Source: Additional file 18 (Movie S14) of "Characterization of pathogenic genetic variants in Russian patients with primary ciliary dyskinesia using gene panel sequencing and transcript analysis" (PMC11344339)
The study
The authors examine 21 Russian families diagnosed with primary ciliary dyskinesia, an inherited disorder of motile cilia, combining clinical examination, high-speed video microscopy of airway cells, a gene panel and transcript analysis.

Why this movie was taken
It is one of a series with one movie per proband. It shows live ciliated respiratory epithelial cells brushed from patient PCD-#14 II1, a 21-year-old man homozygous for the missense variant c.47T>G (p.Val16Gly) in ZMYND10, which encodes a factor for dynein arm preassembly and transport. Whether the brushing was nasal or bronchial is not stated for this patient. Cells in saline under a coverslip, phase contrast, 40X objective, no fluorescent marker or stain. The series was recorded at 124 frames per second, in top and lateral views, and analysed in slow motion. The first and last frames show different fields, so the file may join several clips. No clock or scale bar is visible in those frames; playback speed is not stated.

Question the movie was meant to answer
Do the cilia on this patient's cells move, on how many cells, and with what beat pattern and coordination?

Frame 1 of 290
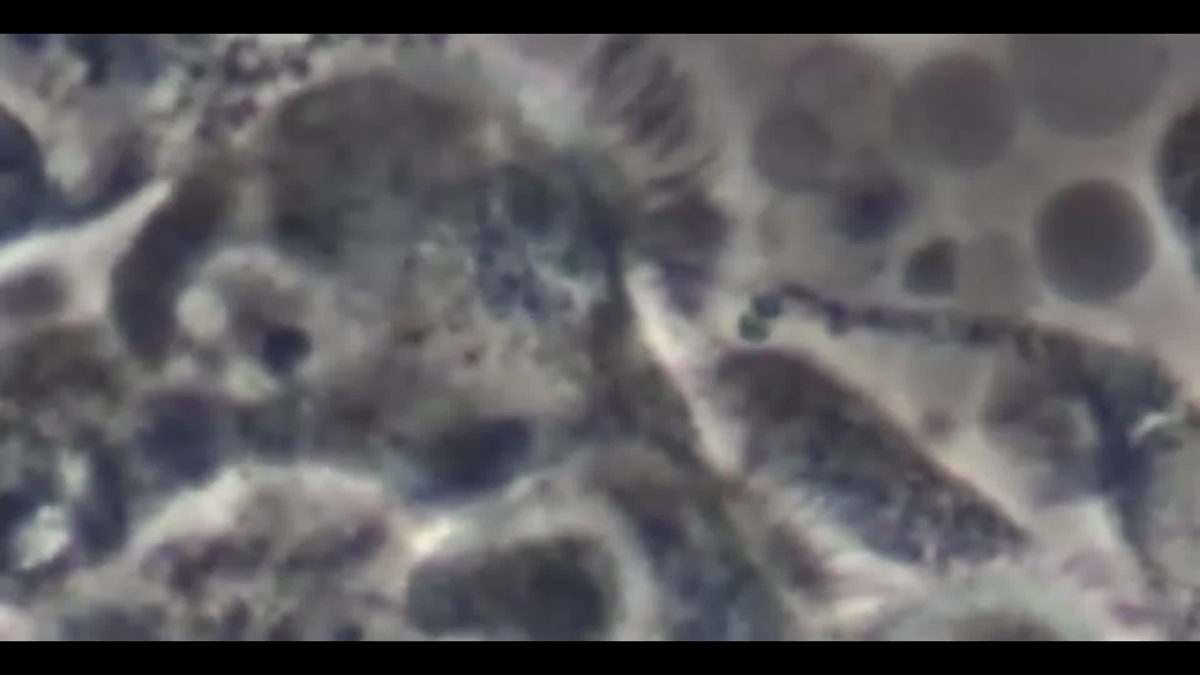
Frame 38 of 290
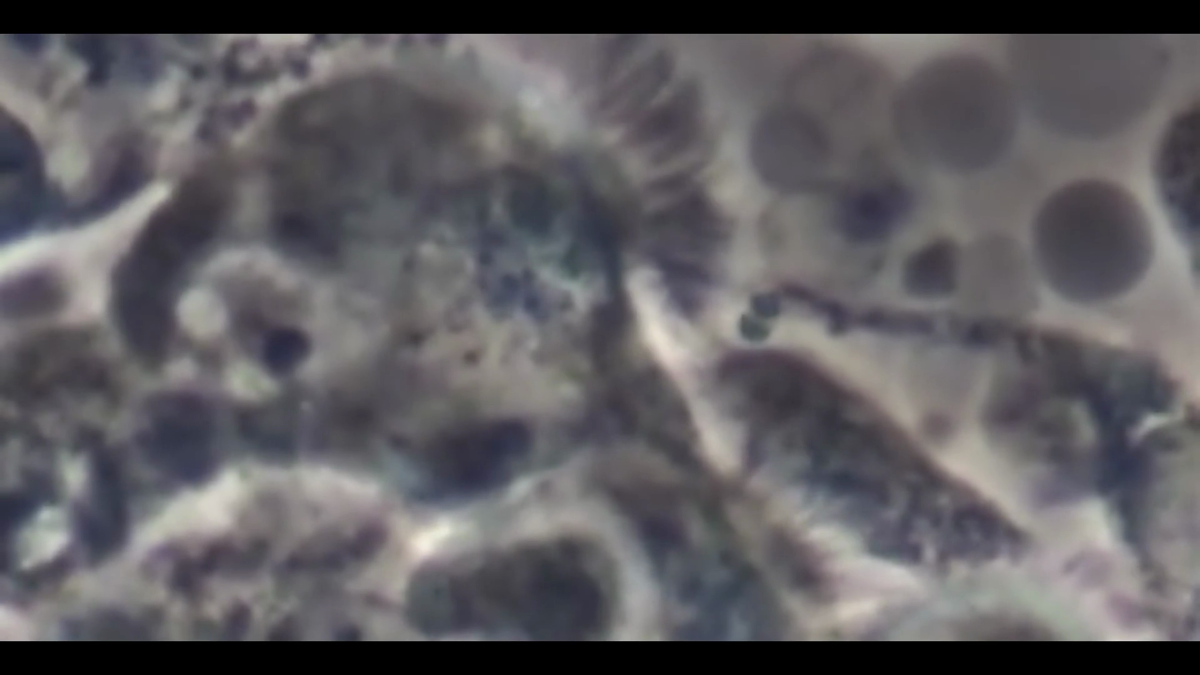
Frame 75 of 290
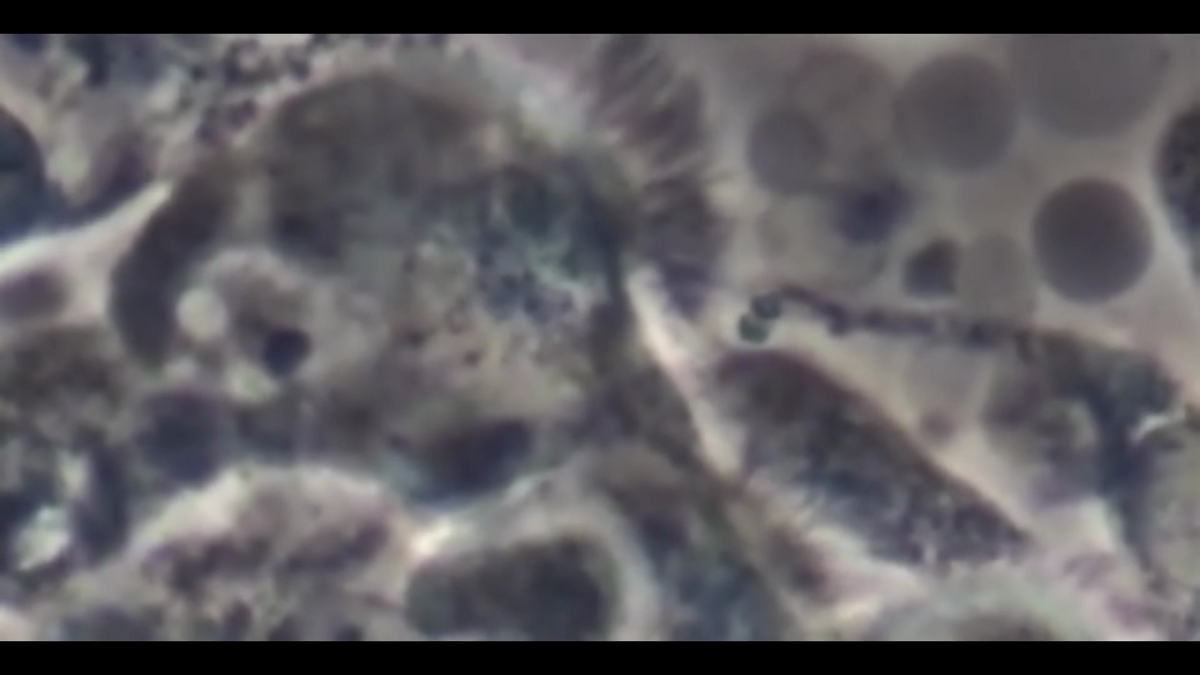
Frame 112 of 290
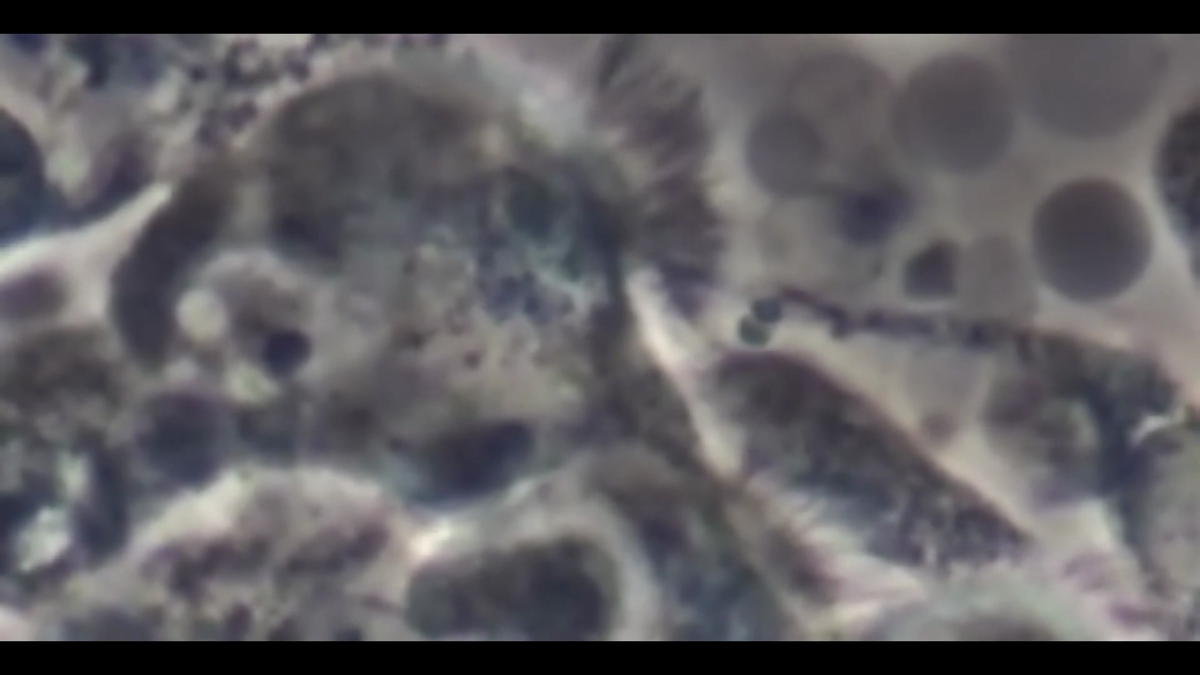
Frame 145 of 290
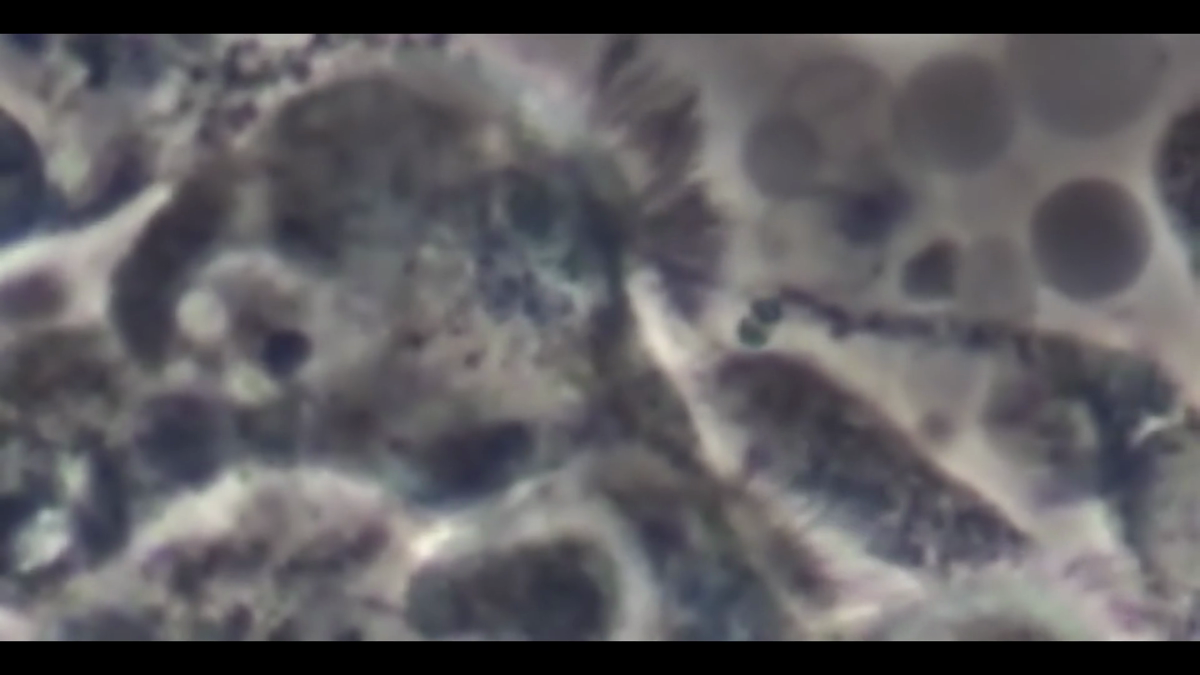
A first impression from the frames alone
Sustained cilia motility on cells homozygous for ZMYND10 p.Val16Gly. Frames: shafts regroup repeatedly in the first field and swing regularly in the second, while the cell bodies hold nearly still. Established: loss of ZMYND10 blocks dynein arm assembly and usually leaves cilia nearly motionless. Inference: this variant leaves enough assembled motor for rhythmic bending in at least some cells, so it may be hypomorphic. Alternatives are that these motile fields were selected, or that the variant is not the full cause. Whether earlier carriers of the same variant had moving cilia needs a literature check.

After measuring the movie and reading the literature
Cilia still beat in a ZMYND10 Val16Gly patient
In two chosen views from one man with two copies of the ZMYND10 Val16Gly variant, airway cilia beat rhythmically but at different rates, as the source paper already reports in words and an earlier paper had partly seen with the same variant.

What decides whether Val16Gly is a partly working allele was not testable here: no rescue, protein level, inner-arm stain or unselected fields. What can be tested is whether the cilia move, and they do.

Loss of ZMYND10 normally prevents assembly of the dynein motors that bend cilia. This movie joins two fields from one homozygous man, with one cut and no looping. Both fields (2 of 2) show rhythmic motion on ciliated edges. Of six zones chosen by eye, five repeat steadily: three at 28-36 frames in field one, and neighbouring tufts at 13 and 19 frames in field two. Each period holds within 3 frames between clip halves, while cell bodies show little or none. A sixth, slow zone is too weak to count. Kymographs show to-and-fro swings. If one file frame equals one camera frame, which is not stated, rates are about 3.4-4.4 Hz and 6.5-9.5 Hz. Different stable periods beside still bodies argue against flow or vibration.

Some measurements warn against over-reading. In field two, 86 of 214 rhythmic blocks lie in border texture that I could not call cilia, a debris edge moves, and the bodies shake weakly. Block counts are therefore not cell counts.

The same measure found no rhythmic blocks in four of four movies described as immotile, and hundreds in the one described as beating (CCDC103), which also has a wide frequency spread. The measure separates moving from still, but uneven beating is not special to ZMYND10.

The best explanation is partial loss of function, at about 65%. Fig. 1G shows DNAH5 in this patient's cilia, unlike LRRC6 patient 13, one cell each. In PMC7909641 one Val16Gly homozygote had minimal residual motility, and one Val16Gly/frameshift patient was immotile. Against it, both had the same dynein-marker pattern, as did two immotile DNAAF2 patients, so those markers do not predict movement. A splice-variant patient was near-completely immotile, so slight motion may be general to ZMYND10 loss.

The observation is not new. The source text says this patient had fewer cells with moving cilia, beating asynchronously with impaired mechanics, in line with earlier data on the same homozygous change. The earlier reference could not be opened. Figures 1 and 4 show this patient and were viewed; additional file 3 was unavailable. What remains new is a set of beat periods from five zones in one movie. Because the fields were chosen and motile cells were reported as reduced, they do not describe the patient's typical motility.

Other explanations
(1) Selected fields exaggerate the patient's motility: about 85%, and compatible with the main reading; the paper says fewer cells moved. (2) Some residual motility is a general feature of ZMYND10 loss, not of this allele: about 20%; a check supports, the immotile compound heterozygote opposes. (3) Another gene or incomplete genotype explains the disease: 5-10%; father untested, but the variant is recurrent and classed pathogenic. (4) Passive motion: under 5% for the 5 firm zones (different stable periods beside still bodies); likely for the strand tip and debris edge, and open for the left border. (5) Sample mix-up: under 3%, untestable.

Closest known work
Nearest opened: PMC7909641. Same homozygous variant (OP-6 II5), respiratory cilia with 'minimal residual movement', DNAI1/2 reduced and kept proximally, DNALI1 absent; compound heterozygote with a frameshift immotile. Differs: no beat periods in the passages read, and its videos were not viewed, so 'minimal' cannot be compared directly with these swings. PMC11344339 (source, opened) reports the observation itself. PMC13194126 (opened): splice variant, near-complete immotility, both arms lost. PMC4732763 (opened by keyword), PMC6044906, PMC5895051: no Val16Gly beat data found by keyword. PMC3738827 and PMC3738835 (2013 gene papers): tried, not open. Left as new: only the numerical beat periods of five zones in this one movie.

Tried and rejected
Looped or duplicated frames: none beyond 144/145. Vibration as the cause of tuft motion: rejected, though clip 2 has a weak body shake (lag 10 frames, r 0.26; about 13 Hz). Noise as rhythm: rejected by zero blocks in 4 immotile movies. Block count as a measure of motile cilia: rejected, since at least 86 of 214 clip 2 blocks are in unidentified border texture. The third clip 2 frequency: downgraded, too few cycles. Fraction of motile cells and absolute frequency: cannot be measured.

